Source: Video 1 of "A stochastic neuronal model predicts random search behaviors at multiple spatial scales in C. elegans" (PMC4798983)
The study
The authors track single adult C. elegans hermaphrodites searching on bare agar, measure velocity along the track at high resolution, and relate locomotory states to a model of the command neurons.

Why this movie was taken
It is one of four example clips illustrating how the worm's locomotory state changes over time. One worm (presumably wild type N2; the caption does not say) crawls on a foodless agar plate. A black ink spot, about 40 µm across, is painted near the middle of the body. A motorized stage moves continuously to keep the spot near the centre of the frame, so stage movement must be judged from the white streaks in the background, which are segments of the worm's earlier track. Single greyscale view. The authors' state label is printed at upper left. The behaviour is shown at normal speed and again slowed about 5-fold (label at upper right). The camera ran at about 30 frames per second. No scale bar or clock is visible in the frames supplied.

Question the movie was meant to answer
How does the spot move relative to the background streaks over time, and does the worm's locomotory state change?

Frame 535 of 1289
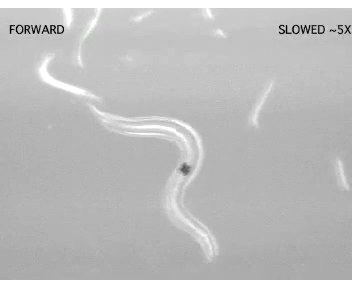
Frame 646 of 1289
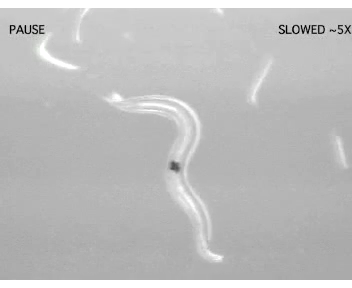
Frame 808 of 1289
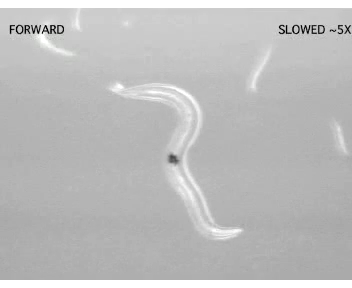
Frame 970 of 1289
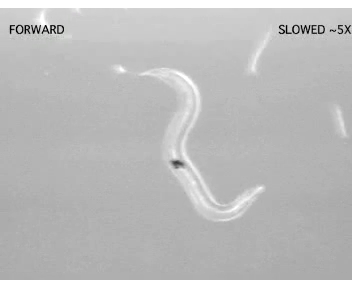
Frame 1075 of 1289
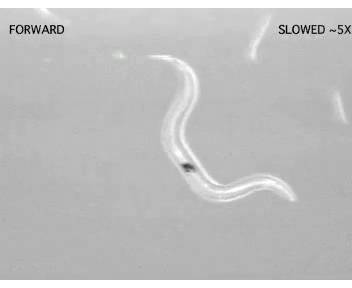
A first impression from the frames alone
Near the restart the tail tip reaches its rearmost position after the ink spot has already begun to advance. Measured against the bright patch, the spot appears rearmost near frame 736 and is creeping forward by 773. The tapered tail tip still extends farther past the patch between 736 and 773, then draws up quickly by 808. The mid-body and tail therefore seem to move in opposite directions for a fraction of a second, so the spot-to-tail distance rises and then falls. Rigid backward sliding, or simple reverse propulsion of the whole body, does not predict this. Possible causes are local relaxation or lengthening of rear body-wall muscle before the wave re-engages, an A-type-driven or posterior muscle effect confined to the tail, or an axial contraction such as a posterior body contraction of the defecation programme. This refines the notes' larger, later tail slip.

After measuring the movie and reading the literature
Worm tail lag at restart is mostly visual
In one pause of one worm, the faint tail tip seems to stretch backward just as the animal restarts, but much of that late stretch appears when the compressed video refreshes, and the trackable rear body trails the middle by only about 1% of the distance between them and for less than a tenth of a second.

The question is whether, as this worm restarts after a brief pause, its tail still moves backward while the mid-body already moves forward. Everything below rests on one pause in one worm. The only other movie with a forward restart, Video 4, could not be tracked well enough in the rear body to test it, so whether it repeats is unknown.

Frames were registered to two agar streaks. During the pause the ink spot slides back 2.5-3 pixels, roughly 10 µm, and is rearmost near frame 748, not 736. Texture in the pre-anal body makes nearly the same excursion and is rearmost near 758. The delay is about 70 ms, two camera frames, and the opposed motion within it is a few tenths of a pixel.

Some of this goes against a purely rigid slide. Corrected for sideways shifts, the distance from spot to pre-anal body rises about 1-1.5 pixels, 1-1.5%, around the restart. It does so in 8 of 8 combinations of reference and rear window, and a rise is also seen in the normal-speed copy. The method recovers injected lengthenings of 1-6 pixels. The later fall that the first reader proposed is clear with two references and not with the other two. A small stretch is thus likely; its recovery is not established.

What caught the eye is larger: the faint tapered tip. Its half-height edge moves back about 8 pixels and then draws up by frame 793. But almost all of its gain after frame 736 arrives in one step between 739 and 745, across a compression refresh at 742. The normal-speed copy refreshes at the same moment, so it cannot settle the matter. The patch beside the tip also dims and recovers. Against an artefact, about 4 pixels of earlier extension are smooth, and so is the outermost quarter-height edge. Real trailing of the thin tail remains possible.

The source paper tracks only the spot and warns that low-contrast tails distort centreline distances. Its plots show pauses with velocities spread around zero, which covers the slow backward slide, but nothing about the tail. A defecation contraction shortens the posterior body, whereas here the first change is a slight lengthening. Muscle or neuron causes are untested.

The late, large tail extension is therefore mostly a matter of visibility. A 70 ms, roughly 1% delay between mid-body and rear may be real, and would need uncompressed video of many pauses.

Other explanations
1. Small real mid-to-rear delay at restart: thrust resumes at mid-body and reaches the pre-anal body about 70 ms later, stretching the compliant body about 1%. For: trough order with non-overlapping CIs for all 3 references; length rise in 8 of 8 combinations; rise also in the normal copy. Against: 2 camera frames, about 1 px, same-footage copies, serially correlated data, recovery inconsistent. About 0.2 that it is biological; it can coexist with the main explanation.
2. Real straightening or trailing of the last tapered tail. For: about 4 px of smooth excess. Against: no trackable texture there, brightness changes together with it. About 0.25.
3. Active rear-muscle relaxation or a tail-only A-type motor effect. Not testable here (no signal); the 1% length rise is compatible but not specific. About 0.04.
4. Posterior contraction of the defecation programme. Against: the first change is a slight lengthening, not the shortening such a contraction needs; the known contraction is scored by body length. Whole-body length and cycle phase were not measured. About 0.01.

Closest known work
PMC4798983 (opened): nearest, same movie. Same: pause within forward movement, slow near-zero or slightly negative spot velocity. Differs: spot only, no tail or length.
PMC4657007 (opened): posterior body contraction scored from body length in freely moving worms, coupled to locomotion. Same: axial length during movement. Differs: a shortening of the defecation cycle, not a slight lengthening at restart.
PMC8560089 (opened): brief muscle inhibition makes the head straighten by internal elastic forces, then undulation resumes. Same: passive mechanics around a brief stop. Differs: imposed, head, viscous fluid.
PMC5780042 (search hit only, not opened): several rhythm-generating sections in the forward circuit.
No search hit described a tail lag at the end of a spontaneous pause; ten or fewer title and abstract searches cannot show absence. What is left as possibly new is only the 70 ms, roughly 1% delay in one event.

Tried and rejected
Fixed-brightness tip threshold: follows brightness and jumps at refreshes. Bright patch as reference: its brightness changes with the tail. Upper-left track as reference: drifts along its own contour. Uncorrected fixed-curve length referenced to 706-715: about 2.2-2.4 px lengthening by 784-796; corrected for lateral shift it is about 1-1.5 px but not zero. My earlier reading of a constant length was too strong and is withdrawn. Window 95 gives up to 4 px, but texture match there falls to r 0.3-0.65 at restart, so it was not used. Geodesic spot-to-tip length varied 130-154 px with visibility and nearby track. The normal copy as an independent codec control fails, because its refresh at 112 coincides with 742. Videos 3 and 4: turnaround of the rear body could not be dated.

